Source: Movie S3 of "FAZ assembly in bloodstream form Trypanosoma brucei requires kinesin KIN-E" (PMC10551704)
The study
T. brucei is a single-celled parasite whose flagellum is normally anchored along much of the cell body by the flagellum attachment zone. The authors deplete the trypanosome-specific kinesin KIN-E by tetracycline-inducible RNAi in cultured bloodstream-form cells (90-13 background) and examine the consequences.

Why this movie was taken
It is part of live imaging of cell and flagellum behaviour, alongside movies of the parental 90-13 line. It shows KIN-E RNAi cells 24 h after induction with 1 µg/ml tetracycline, in a glass-bottom dish on an Olympus IX71 microscope with an sCMOS camera. It is a single greyscale panel with no fluorescent marker; the exact contrast method is not stated. The caption gives one frame every 20 ms (Methods says 20 frames/s), played at 25 frames/s; 401 frames would be about 8 s at 20 ms. No clock, labels or scale bar are seen in the first and last frames.

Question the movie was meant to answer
How are the flagella arranged relative to the cell body in these cells, and what movement, if any, does each show?

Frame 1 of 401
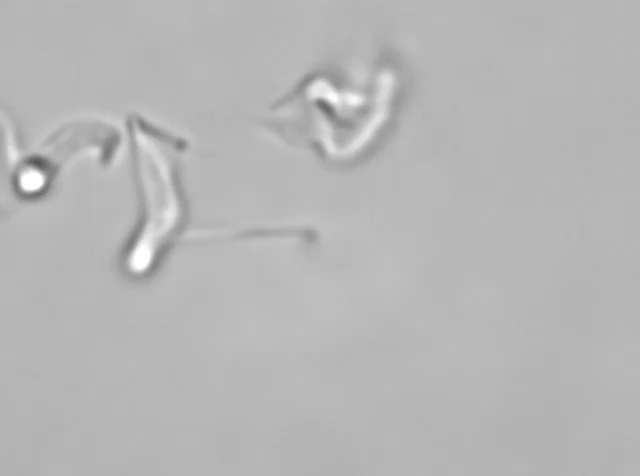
Bloodstream-form *T. brucei* swims with a single flagellum, whose 9+2 axoneme bends by dynein-driven microtubule sliding alongside the paraflagellar rod. The flagellum exits a pocket near the posterior end and is normally held along the body by the flagellum attachment zone (FAZ), leaving only a short free tip at the anterior. Its beat therefore bends the cell as well and drives swimming. Before division, the cell builds a second flagellum from the posterior side, with its own FAZ. After 24 h of KIN-E depletion, the test is whether flagella remain attached and whether detached ones can still beat.

The central cell appears to carry two flagella in different arrangements. One probably follows the body and extends past its tapered, presumably anterior, end as a short, angled free tip. The other leaves the side of the body near the blunt, probably posterior, end and projects as a long, nearly straight filament, free along its visible length. Its origin near the expected pocket suggests a new flagellum that failed to attach laterally, although without a marker its age is inferred. The neighbour at upper right is folded, with several thin projections that cannot be assigned confidently. One still cannot show whether any flagellum is beating.

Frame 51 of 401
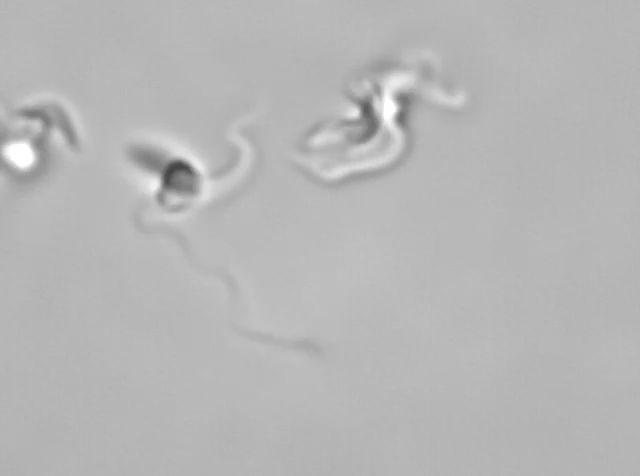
The long detached flagellum is motile. Over about 1 s (by the caption's timing) it goes from nearly straight to a loop, then a hairpin, and now carries several shallow bends at once along a length exceeding the visible body. Drag from the turning cell would mostly sweep or curl it, so these multiple bends favour dynein-driven beating, meaning axonemal motility survives without lateral attachment. Its base also becomes visible: the flagellum leaves the flank a little short of the blunt end, doubles back in a tight proximal hairpin, sometimes behind the body, and only then runs out long. It is one filament, and a subterminal exit fits the flagellar pocket.

The other flagellum also moves, but together with the tapering anterior half of the body: its tip hooks, straightens and undulates as the body bends, as expected if the FAZ still couples them. The cell twists and reorients, partly end-on now, yet travels little. That is not by itself a defect, because most cultured bloodstream forms tumble in plain medium (PMC3499580). The neighbours also flex vigorously, but the folded one's projections remain unassignable.

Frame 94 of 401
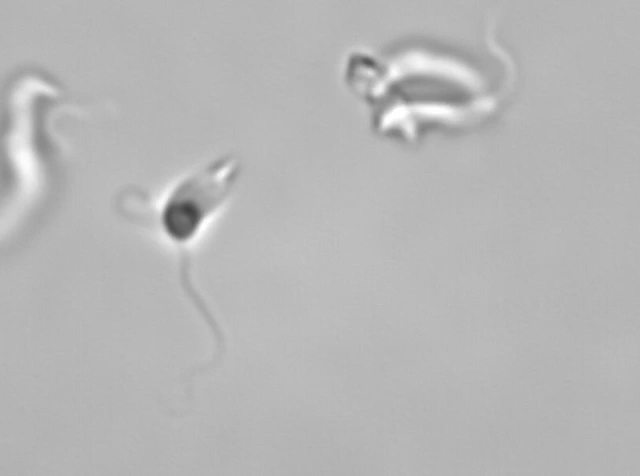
The detached flagellum keeps beating. In just under a second it goes from shallow bends to a distal hook, then a tight serpentine, a broader wave, a nearly straight stretch, and now an S with a curled tip. Repeated bending and recovery confirms that its axoneme is still active, though the apparent shortening is probably tilt out of focus.

The attached flagellum behaves differently: its tip loops back while the anterior body curls into a U, so its bending force is still passed to the cell. The cell then swings end-on without travelling far, as a tumbling cell would.

In side view the detached flagellum can be followed to its base: it leaves the flank between the blunt end and mid-body, throws a small loop there, passes under the body and reappears nearer mid-body. The mid-body exit is therefore a crossing, and a subterminal origin near the flagellar pocket fits best. As the cell turns end-on, the loop stands out on one side and the long distal part on the other.

The folded neighbour briefly extends, showing several tapered projections at one end. It may be a cell that has not completed division, but overlapping folds could look the same. A thin curved strand also appears beside the left-hand cell.

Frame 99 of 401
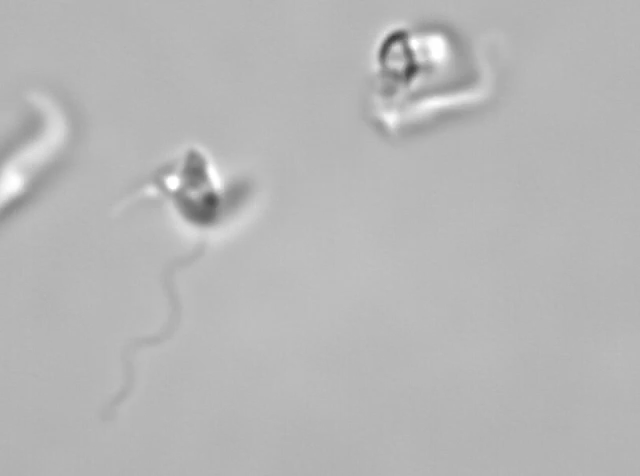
The detached flagellum is bending along its own length, and its wave can now be followed in part. Over about 0.1 s by the caption's timing, a sharp bend forms close to the body and shifts outward, by about 6% of the visible flagellum per frame over three successive frames; a distal hook opens, and the filament ends as a train of shorter, shallower bends. This apparent base-to-tip progression is opposite to the tip-to-base wave that usually drives trypanosomes forward. Forward-swimming T. brucei beats near 18 Hz (PMC3499580), so with only a few frames per cycle the direction remains provisional.

The other flagellum uncurls into a lash and is then drawn in beside the body as the cell folds and turns. The cell pivots but barely travels. In T. brucei, base-to-tip waves mixed with forward ones turn the cell in place (PMC3499580), so this may be ordinary tumbling rather than a consequence of having a free flagellum.

The folded neighbour opens, swings one tapered arm and refolds, so its body is being actively bent. The left-hand cell briefly shows a thin projection from its side, possibly another free flagellum, but it is too blurred to assign.

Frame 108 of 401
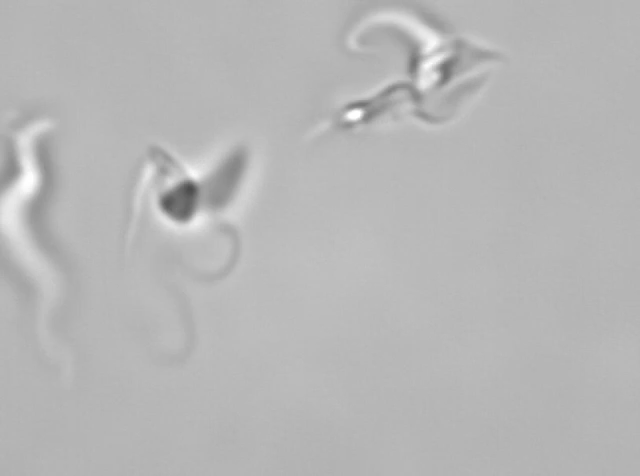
The detached flagellum switches between quite different bending states within about 0.2 s. Its train of short bends gives way to a gentle arc with a hooked tip, then an S and a nearly straight stretch. A tight bend then appears beside the body and widens into a large loop one frame later, while the distal part is also curved. A bend growing from the proximal end fits the suspected base-to-tip propagation, but folding of the cell at the same moment could help push that stretch into a loop.

The body opens from a U to a shallow crescent, then refolds into a V. The attached flagellum stays with the tapered end, its tip doubling back and then trailing as a lash.

The folded neighbour unfolds into two separately bending arms and two pointed ends meeting at a common middle. This strengthens the case for incompletely separated daughters, though entangled cells remain possible. The left-hand cell shows a curled thin side projection, more convincing as a free flagellum, before it is lost from view.

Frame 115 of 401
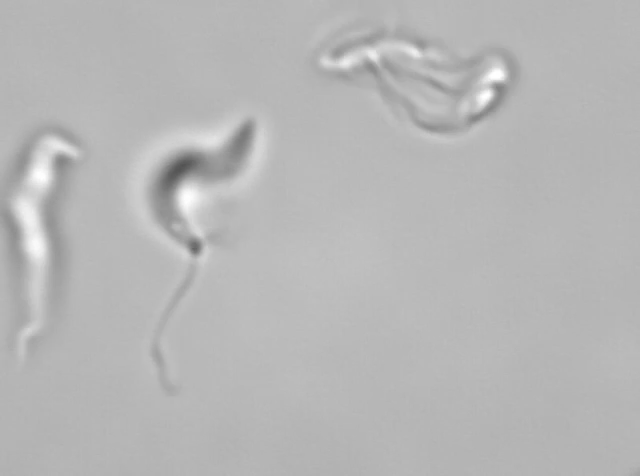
The detached flagellum is beating in three dimensions. Within about 60 ms its large proximal loop flattens near where it formed, without visibly travelling outward, which weakens the case for base-to-tip waves; unfolding of the body or tilt may have helped remove it. The filament then looks short, with a dark dot at its end, probably where it turns along the optical axis. It reappears as a long, gentle curve with a distal kink, so the shortening was only apparent.

The body opens from its end-on fold into a C, carrying its anterior end down onto this filament. They now seem continuous, but just before they met the filament could be traced past that end to the opposite, blunt arm, so the two only cross. The faint side projection at the crossing, which lies on the blunt-arm side, is therefore probably the detached filament's own proximal stretch.

The left-hand cell's thin tip hooks and straightens as its body bends, consistent with an attached flagellum; its suspected free one is not visible. The folded neighbour gathers its arms into a bundle, leaving thin strands between two thicker ends that could be flagella or body edges.

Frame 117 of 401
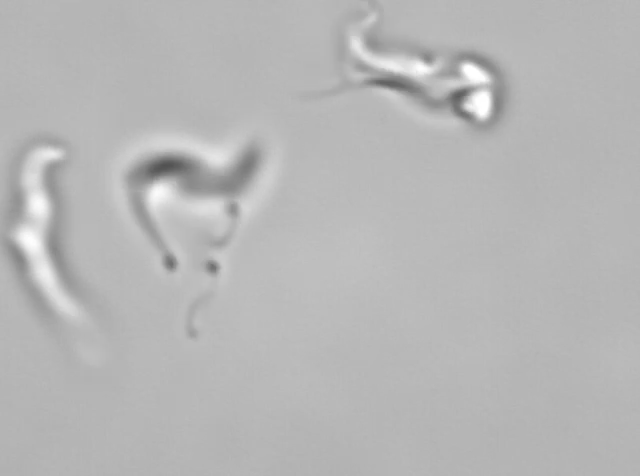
The detached flagellum is separate from the body's anterior end: within about 40 ms the anterior arm swings away, and the filament can be traced past it to the body near its opposite, probably posterior, arm. This confirms that the two only crossed and again favours an origin near the flagellar pocket, although the exit point itself is not resolved here.

The detached flagellum then changes from a nearly straight course into curved segments separated by a gap and dark dots. It has probably not broken; a non-planar wave would make parts turn along the optical axis or leave focus. The anterior arm also ends in a dot, perhaps its attached flagellum seen end-on.

The folded neighbour opens into two arms meeting at paired rounded ends, one arm trailing a thin filament. This fits daughters still joined posteriorly, but folding remains possible. The left-hand cell's tip sweeps and blurs as its body bends.

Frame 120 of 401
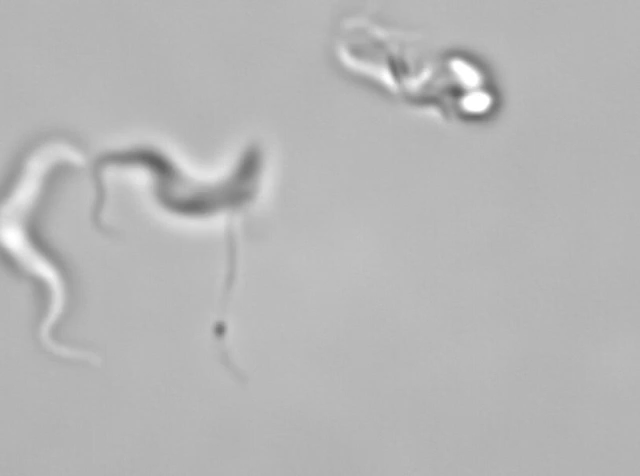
The detached flagellum is intact and still bending. Within about 60 ms its separate-looking segments join into one zigzag with a hooked tip, pull almost straight, then bend again distally beyond a single dark dot. This supports focus and tilt as the cause of the earlier gap. When straight, the filament traces to the body's underside, just short of the blunt arm, which again favours an exit near the posterior flagellar pocket, although a hidden proximal stretch remains possible.

The attached flagellum still bends with the anterior body. A sharp bend shifts from the thick body to where the thin free tip begins, while the posterior arm barely moves. This resembles a base-to-tip bend, but it may be aliased.

The left-hand cell's tapered end comes into focus and forms an S that continues smoothly into its tip, as with an attached flagellum; no second one is visible. The folded neighbour's arms close and cross while its paired rounded ends stay together, consistent with a posterior connection.

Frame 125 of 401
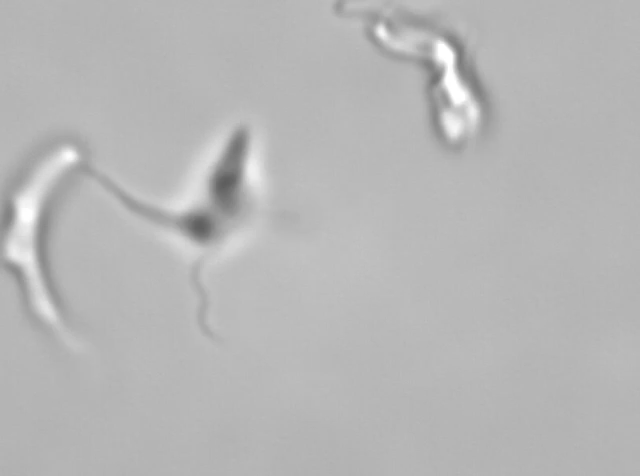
The attached flagellum seems to be passing bends toward its tip. Within about 100 ms, its hook slips off the end, the bend at the shoulder of the anterior body sharpens, a loop appears distally and tightens, and the flagellum straightens. The loop lasts for successive frames, so this sequence strengthens the base-to-tip reading, though aliasing remains possible. In T. brucei such waves, interspersed with forward ones, turn the cell or make it tumble, and in culture medium this is frequent (PMC3499580). It would fit this cell folding into a V without travelling far, and need not reflect KIN-E loss. The straightened flagellum reaches the left-hand cell's end, probably only overlapping it.

The detached flagellum goes from a long curve through a hook to a short zigzag, so it keeps beating while part probably tilts or lies behind the body. Its visible exit shifts from beside the blunt arm to the fold of the V, and a faint strand shows on the far side of the blunt arm; the proximal part probably crosses behind the body again, so the shift is no evidence against a subterminal exit.

The left-hand cell's S opens into an arc. The folded neighbour's rounded ends swing round together as its arms line up, so they still look connected.

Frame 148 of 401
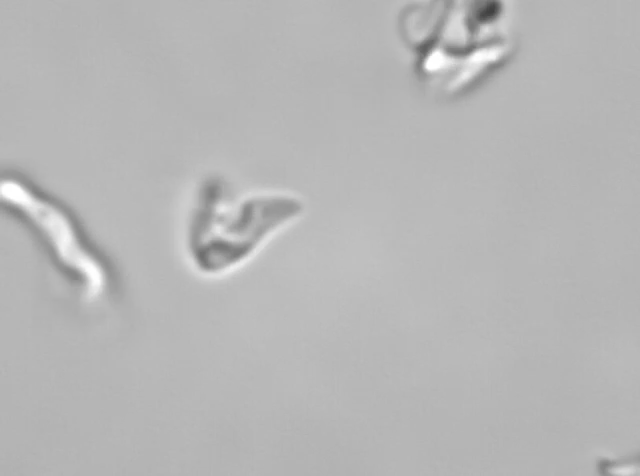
The central cell is rolling and refolding, so its two flagella sweep mostly out of view rather than stop. In under 0.1 s the attached flagellum coils at its tip as the anterior arm shortens, pulling clear of the left-hand cell, so the two had only overlapped. The detached flagellum meanwhile opens from a zigzag into a single arc from the fold. Two faint loops then appear on different sides of the nearly end-on body, as if both flagella are bending out of the focal plane. One flagellum next stands out from the flank for about 0.15 s, first doubled as a narrow hairpin and then as a straight rod; it leaves beside the blunt half, as the detached one would, but I cannot exclude the other. The body ends as a V with both flagella probably lying across it or along the optical axis. The cell still reorients without travelling far.

The left-hand cell unbends its hooked end into a shallow S and for about three frames shows a thin curved filament leaving its flank, keeping a second, free flagellum plausible. The folded neighbour splays several thin filaments from one end, supporting more than one flagellum, then folds again.

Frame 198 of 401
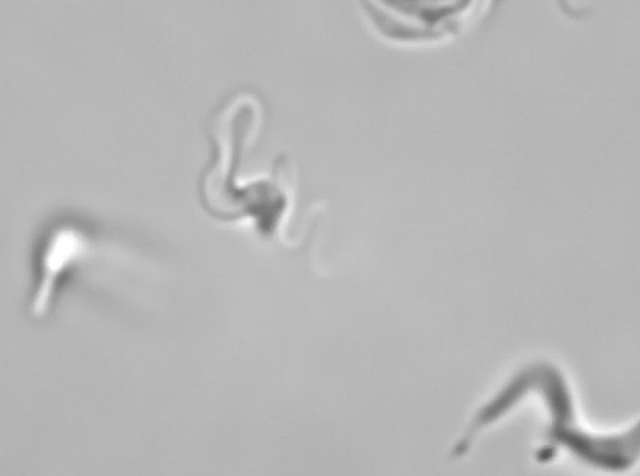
Both flagella are still beating after swinging out of view, and for much of this second they can be told apart. The attached flagellum continues from the tapering anterior arm, and its free tip hooks, extends in waves and hooks again as the arm bends. The detached flagellum swings from above the body to the opposite side from that arm, becomes nearly straight, then packs into a tight serpentine about 0.16 s later. This bending while the nearby blunt end moves little supports an active axoneme rather than passive trailing.

The detached flagellum again meets the body beside the folded, blunt half, as a subterminal exit predicts. The anterior arm ends as a long hairpin, probably its flagellum doubling back, though a locally lifted stretch is possible. The cell mainly reorients rather than swims.

The left-hand cell tilts end-on, with faint strands I cannot assign. The folded neighbour is leaving the field, and a newly arriving cell bends strongly near a thin projection.

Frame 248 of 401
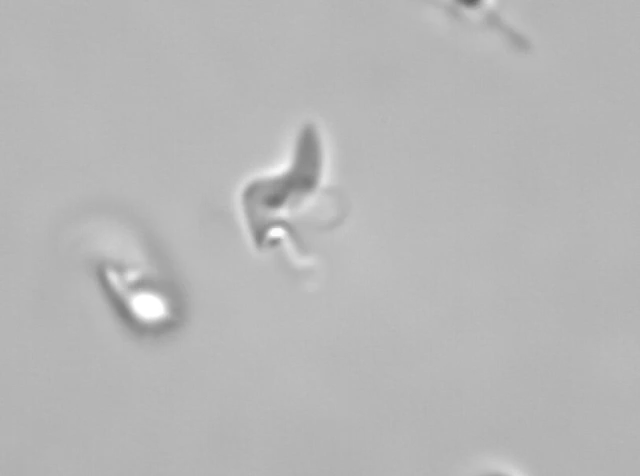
The central cell stretches out, and this shows the flagellar arrangement more clearly. One flagellum continues from the tapering anterior arm, so a bend in that arm passes into its free tip. The other hangs free as a wavy filament. It stays active, going from a tight serpentine to a short tilted stub, then a long wave with a hairpin turn and finally a faint loop from the opposite flank, probably because the body has rolled. While the cell is folded this flagellum leaves beside the blunt arm and throws a proximal loop; when the cell stretches it seems to leave near mid-body, but a strand looping against the same flank suggests that its proximal part lies across the body. In three successive frames a sharp bend moves outward from the base, a second short run suggesting base-to-tip waves in the free flagellum.

The cell coils, extends and refolds into a Z within about a second, yet shifts little.

The newly arrived cell briefly shows a long filament rising from mid-body plus a thin projection at one end, possibly a second case of a detached flagellum, before it leaves. The left-hand cell whips one tapering tip that moves with its body, as an attached flagellum would.

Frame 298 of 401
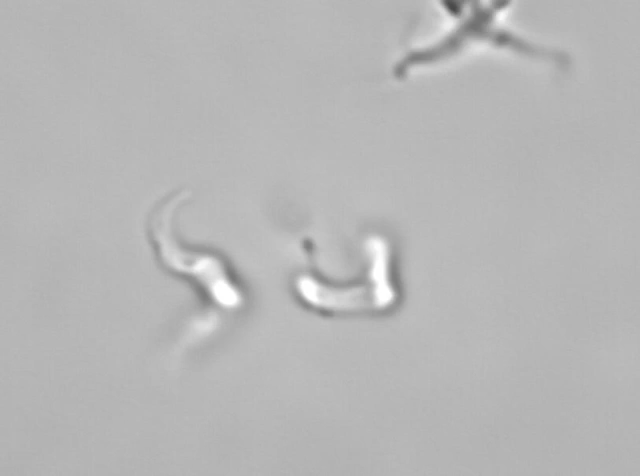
The central cell still bends through two flagella with different mechanical coupling. The attached flagellum continues from the tapered arm and extends as a wavy tip while that arm curls into a U. About 0.34 s later, the cell opens into a Z and the arm and tip still move as a unit. The detached flagellum now loops from the opposite, blunter half, well away from that tip. It was out of focus or reduced to a stub just before, so it probably tilts repeatedly rather than stopping. The body then folds onto itself and reopens as a U, shifting by less than a body length. The remaining thin projection is most likely the detached flagellum, because for several frames it crosses the blunt arm just short of its end, while the other arm separately carries the attached tip.

The left-hand cell passes an undulation through its body into a thin tip, as FAZ coupling predicts. It also carries a second flagellum: for about 0.1 s a long filament leaves a bulge on its mid-body flank, forms a loop, a wave and a folded zigzag, while the anterior tip is visible elsewhere. This makes a second detached, beating flagellum likely.

At the field edge, several bending arms converge on a common centre; this is probably the folded neighbour returning, consistent with incomplete division or entangled cells.

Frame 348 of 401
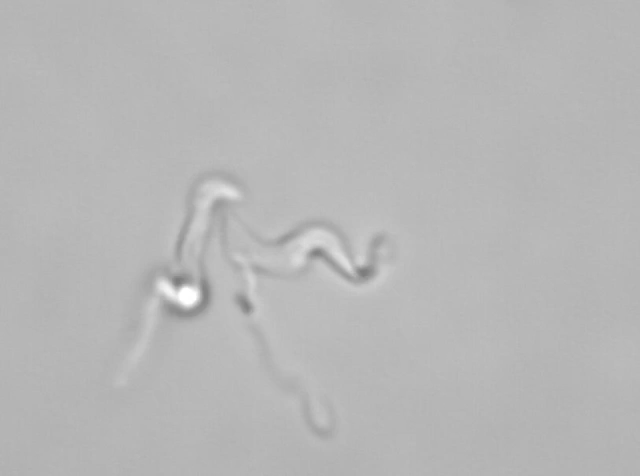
The central cell holds its body extended long enough to show both flagella at once. The detached one leaves the flank between the pale posterior end and the thicker mid-body, the same subterminal site glimpsed earlier and a good fit to a flagellar pocket exit, although the pocket itself is unseen. It looks like a short stub, packs into folds, then unfurls within about 0.2 s into a long sinuous filament, and ends straighter with a distal hairpin. The posterior body barely bends meanwhile, so its own axoneme is probably driving these waves; the stub was mostly tilt.

The attached flagellum hooks, folds back and undulates with the tapered anterior arm, as FAZ coupling predicts. The cell still goes almost nowhere.

The left-hand cell's second filament recurs: it curves beside the body, then stretches from the flank between the two cells, loops against the flank and waves out to the side. Its base returns to the mid-body flank while the tapered tip beats separately, supporting a second detached flagellum. The two cells' ends meet, probably by overlap or brief contact. The multi-armed neighbour leaves the field.

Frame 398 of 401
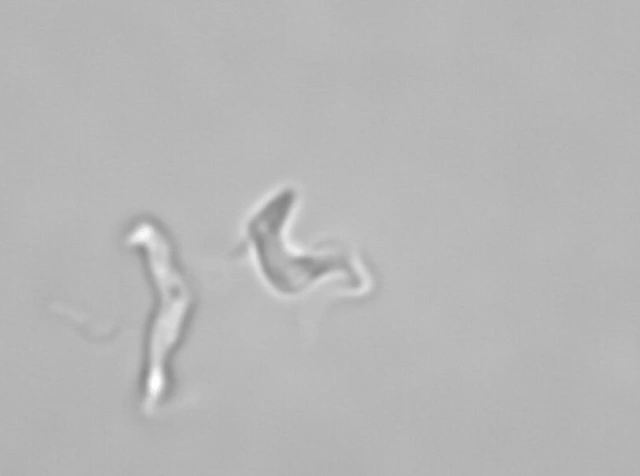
The central cell's detached flagellum is still actively bending as the movie closes. In about 1 s it goes from a long curve to a hooked filament, a tight proximal coil with a trailing tip, a broad hairpin and a short stub, and is now mostly out of focus. Its visible base repeatedly returns to the flank just short of the presumed posterior end, even as the body coils and rolls, which strengthens the subterminal, pocket-like exit.

The attached flagellum still moves with the anterior arm, which stretches into an S and refolds, while the cell stays nearly in place. Both axonemes are therefore motile but differently coupled. Probably the new flagellum failed to attach through its FAZ: depleting another attachment protein, FLA3, also frees the new flagellum while the old one stays attached and the free one keeps beating (PMC3546053). Age here still needs a marker.

The left-hand cell separates without visible tethering, so the two had only overlapped or briefly touched. A thin filament leaves its mid-body flank, coils into a loop and then unrolls into a wave while the anterior tip bends separately, so its second detached flagellum is also motile.

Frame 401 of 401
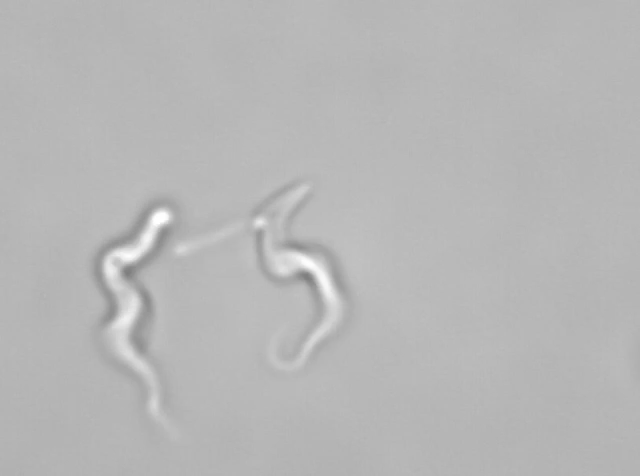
The detached flagellum of the central cell remains intact: within about 60 ms it goes from a faint stub to a filament with a doubled distal end, then to a nearly straight one. The stub was therefore largely tilt or defocus. The filament meets the flank at a bright dot just short of the presumed posterior end, again fitting a subterminal pocket exit. That end barely moves, while the anterior arm unfolds into a long C and its attached flagellum hooks at the tip, so the two flagella remain differently coupled to the body.

The left-hand cell's side filament again traces to the mid-body flank. It straightens, then packs into a short zigzag and fades as the body takes on an undulation continuing into its tapered tip. This supports a second detached, beating flagellum, although it may emerge farther back and stay hidden against the body. Both cells thus favour failed lateral attachment over lost motility; linking that to KIN-E depends on comparison with the parental line.

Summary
A trypanosome swims by dynein-driven bending of its flagellum, which the flagellum attachment zone (FAZ) normally couples to the body. Here the central cell carries two motile flagella with different coupling. At 0 s, one follows the tapered, presumably anterior, end, while the other projects from the flank as a long free filament. Within the first second the free one shows its base just short of the blunt end, with a proximal loop that often passes behind the body and makes the exit seem to wander toward mid-body. By 1.0 s it carries several bends at once, and from 1.9 to 2.5 s it switches between loops, serpentines and straight stretches, with apparent breaks explained by tilt or defocus. The attached flagellum bends with the anterior body, and at 2.4–2.5 s bends seem to move toward its tip. Both keep beating through 8.0 s, while the cell coils, rolls and drifts by less than a body length. Parental cells filmed the same way also stay within about a body length, so poor progress cannot be credited to the free flagellum. The left-hand cell probably has a second detached flagellum, hinted at from about 1.3 s and clear from about 5.7 s. A multi-armed neighbour may be incompletely divided. Times assume 20 ms per frame; at the Methods rate they would be 2.5-fold longer.

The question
The movie answers this well for the central cell's arrangement and motility, less so for waveform and cause. One flagellum is laterally detached along its visible length and bends independently (frames 51, 108, 125, 348). The other remains coupled to the anterior body and extends beyond it as a free tip (frames 125, 298, 401). Frames 28–33, 82–90, 313–331 and 348–401 place the detached flagellum's exit just short of the presumed posterior end, as expected for a flagellar pocket. The parental movies show the contrast: flagella follow the body to a free anterior tip, in both a single and a dividing cell, and neither shows a long free filament. Loss of KIN-E is therefore the likely cause, though two example cells give no frequency. Which flagellum is new is inferred; after FLA3 depletion the new flagellum detaches, the old one stays attached, and the free one keeps growing and beating (PMC3546053). Beat rate is unreliable at this sampling.

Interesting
First, bends appeared to travel base-to-tip in the attached flagellum (frames 120–125) and, in short runs, in the detached one (frames 96–98 and 230–232). In T. brucei such waves, interspersed with forward ones, make cells tumble and are frequent in culture medium (PMC3499580), and the parental cell also passes a loop to its tip. This is probably normal behaviour retained by both axonemes rather than a defect. Confidence is low to moderate; imaging at several hundred frames per second, with parental cells, would test it.

Second, the multi-armed neighbour opens into arms meeting at paired rounded ends (frames 108–125), perhaps daughters that failed to separate because a detached new flagellum disturbed cytokinesis, as FLA3 depletion does (PMC3546053). The dividing parental cell is also joined at its posterior ends, so this could be ordinary late division, or entangled cells. Confidence is low. DNA staining, with basal body and FAZ markers, and lineage imaging would distinguish these.

Third, the detached flagellum forms tight serpentines and coils while the nearby posterior body barely moves (frames 198, 348–398). Releasing it from the body's stiffness may permit sharper bending along its whole length. Independent bending is well supported, but the mechanical explanation is a guess, because the attached flagellum's free tip, and the parental one, also curl tightly. Three-dimensional high-speed curvature measurements at matched distances from the base could test it.

